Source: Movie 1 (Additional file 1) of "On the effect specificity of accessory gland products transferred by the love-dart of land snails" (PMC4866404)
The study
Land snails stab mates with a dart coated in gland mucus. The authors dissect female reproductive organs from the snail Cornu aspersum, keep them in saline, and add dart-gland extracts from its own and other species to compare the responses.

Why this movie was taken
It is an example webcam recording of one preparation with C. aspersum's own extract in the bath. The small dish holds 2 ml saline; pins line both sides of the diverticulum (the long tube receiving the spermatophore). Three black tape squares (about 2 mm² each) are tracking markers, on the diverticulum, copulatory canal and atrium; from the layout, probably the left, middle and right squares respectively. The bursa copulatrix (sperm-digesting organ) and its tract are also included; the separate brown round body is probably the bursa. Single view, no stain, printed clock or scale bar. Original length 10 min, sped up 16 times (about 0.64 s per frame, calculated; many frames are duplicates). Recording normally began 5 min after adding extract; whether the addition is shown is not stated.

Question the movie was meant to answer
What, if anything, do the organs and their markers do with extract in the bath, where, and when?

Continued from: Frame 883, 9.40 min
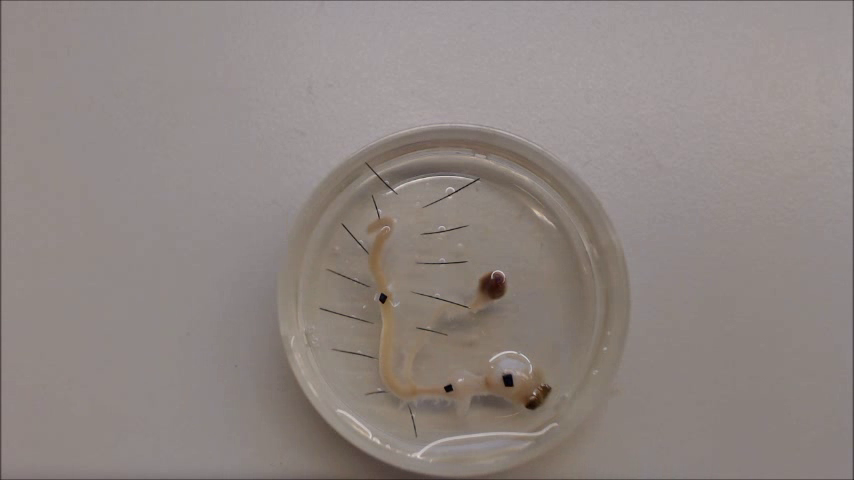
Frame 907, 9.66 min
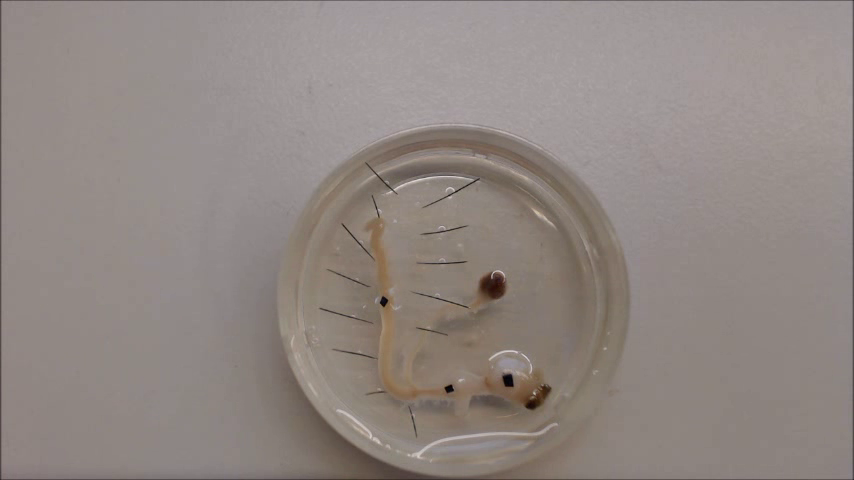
The diverticulum is releasing the outward bow of its fourth cycle while its tip stays hooked. The bow changes little until about 9.57 min. Over the next five seconds or so the stretch between hook and square straightens toward the bursa, uncovering the end of a pin it had lain across, and the hook's bend shifts the other way. Longitudinal muscle shortened on the inner side of the bow probably loses tone, though shortening of the opposite wall, or slipping off the pin or surface, could also straighten it.

The hook becomes more compact, so its muscle is probably still contracting, although a turn in depth would look similar. It does not travel down the tube, which gives no new support for bending spreading toward the canal in this cycle.

The diverticulum square slides toward the canal throughout, by a little under half its width. The canal square finishes its shift away from the bursa side by about 9.55 min, having moved about half its width since 9.2 min, and then holds. The atrium and bursa stay put. The bursa tract is easier to see in this sharper frame, which does not show that it has opened.

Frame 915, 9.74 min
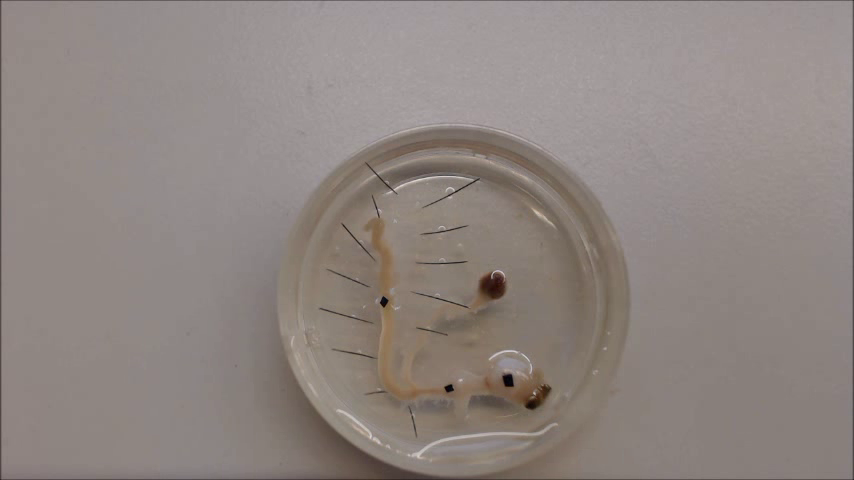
The diverticulum does more than release its outward bow: the stretch just below the tip hook now bends the other way. Over about five seconds it goes from nearly straight to slightly wavy, with a small kink bulging toward the bursa side and a little more of the neighbouring pin's end uncovered. Loss of tone alone would be expected to leave the tube straight, so this slightly favours the alternative in my last note, that longitudinal muscle on the opposite wall is shortening. Elastic recoil or the hook pushing on a slack tube could also buckle it.

The hook itself stays folded at the tip, so its muscle is probably still holding tone. A new curve forming on its canal side fits activity spreading toward the canal, but the shift is well under a tube width and no narrowing travels. All three squares, the canal, atrium and bursa stay still, so the markers miss this bending.

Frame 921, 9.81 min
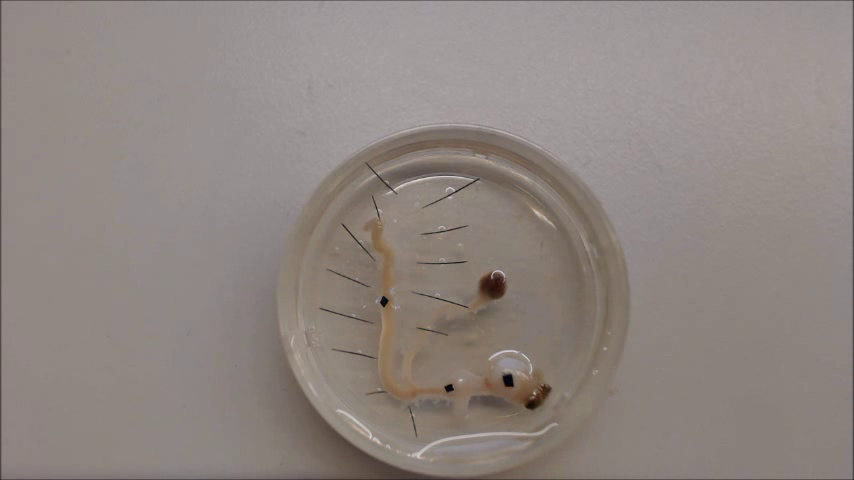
The diverticulum sharpens the small kink on the canal side of its tip hook, so the reverse bend continues to develop. Over about four seconds the neck of the hook shifts slightly away from the bursa while the kink below it stays bulged toward the bursa, turning a gentle wave into a clearer step. The displacement is only a fraction of a tube width, but it continues the direction of the last few seconds. This fits longitudinal muscle shortening on opposite sides of neighbouring stretches, though a still-tightening hook could buckle a slack tube beneath it in the same way.

The kink becomes sharper without advancing toward the square, so this adds little support for bending spreading toward the canal, and no narrowing travels. The stretch beside the square stays nearly straight. All three squares, the canal, atrium and bursa hold still, so this activity remains local to the free end and unrecorded by the markers.

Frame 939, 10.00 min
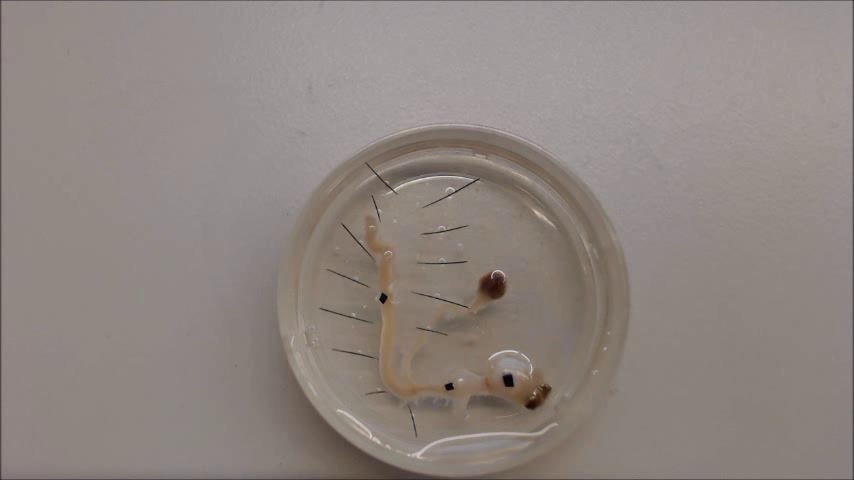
The diverticulum shifts its bend from the tip to the stretch below. Over about eleven seconds, the kink sharpens into a near right-angled elbow, while the tip hook opens and the tip ends upright. Longitudinal muscle is probably losing tone at the tip as one side of the wall shortens at the elbow. This supports activity spreading toward the canal more than my last two notes allowed, although the elbow itself gains little ground and no narrowing travels. A glint appears early at the elbow and enlarges, so contact with the saline surface may help hold the fold.

The diverticulum square moves tipward by a little under half its width, which fits mild shortening between square and elbow or a pull from the bend. The canal square follows with a smaller step back toward the bursa side, about a fifth of its width, again as if the two organs are mechanically linked. The atrium square and the bursa stay put. The recording ends mid-cycle: recurrent bending is clear, but without a control it cannot be credited to the extract.

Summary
The isolated tract moves without the central nervous system, so its own muscle, perhaps with local nerve cells, must drive it. At 0.00 min the diverticulum lies extended. The copulatory canal first arches toward the bursa side until about 0.17 min, then straightens past its starting place by 0.77 min and largely keeps that position. It jerks back toward the bursa side at 5.6–5.8 min, looking thinner, and mostly returns by 6.3 min; a smaller shift away from the bursa follows at 9.2–9.55 min. The diverticulum's free end bends in repeated rounds. It hooks by 1.67 min and opens mainly at 2.1–2.5 min. A second bend forms near the tip by about 4 min and travels a little over two tube widths toward the square by 4.75 min. A third folds the tip back by 6.6 min and releases by 7.5–8.5 min. A fourth begins near 8.5 min and is unfinished at 10.00 min. The canal side of the diverticulum also sways twice, at about 3.3–4.0 and 5.4–6.3 min, each time straightening first near the square and last near the canal. Longitudinal muscle probably shortens on one side of the wall while neighbouring stretches relax. Slim stretches appear at times, but none convincingly travels as a constriction. The atrium and bursa stay nearly still.

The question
This movie answers partly. With extract presumably present, the canal square ends its first movement more than one square-width from where it started (compare 0.00 and 1.88 min). It moves again by nearly one width at 5.8 min and about half a width at 9.2–9.55 min. The diverticulum bends in at least four rounds, mostly between its square and free tip (1.88, 4.75, 9.36 and 10.00 min). Its square shifts little until the last minute, when it moves up to nearly one width, so the markers miss most of the activity. The atrium square does not move appreciably. The free end's visible path is about a tenth shorter at 7.3–8.5 min than in the first minute, but lifting toward the surface could explain some of that. In separate tests, *C. aspersum* mucus shortened this organ by 4.8% within 5 min, whereas saline let it lengthen (PMC5358325). The companion recording with *Eobania vermiculata* extract shows the diverticulum shortening soon after the addition, without repeated hooks, but it covers less than a minute. Clear peristalsis and closure of the bursa tract are not shown. Without a saline recording or a visible addition, the movie cannot say whether the extract caused or altered this activity.

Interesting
First, the bends recur from the tip, with onsets roughly two to three minutes apart, and the first two shift toward the canal. Both sways of the canal side are ending as the next bend begins at the tip. A slow pacemaker, or a wave that restarts once the last has run out, could produce this. I am fairly sure of the recurrence, but not of the pacemaker. Recording saline controls, cutting off the tip and blocking nerve activity would test it.

Second, the canal moves in separate episodes. At 5.6 min it jerks and thins while the diverticulum's canal side is swaying, yet the first sway, at 3.3–4.0 min, leaves the canal still. The canal may therefore contract on its own and not only follow its neighbour, although the late shift, close in time to the diverticulum square's, looks like mechanical coupling. Early settling could contribute to the first episode. Separating the two organs and measuring force in each would help.

Third, the diverticulum bends instead of visibly squeezing. Its longitudinal muscle may be activated unevenly around the wall, or an unrestrained tip may turn shortening into bending. My confidence is low, because surface contact could shape folds. Fully submerging the tube, tracking its midline and width, and staining its muscle layers would distinguish these.

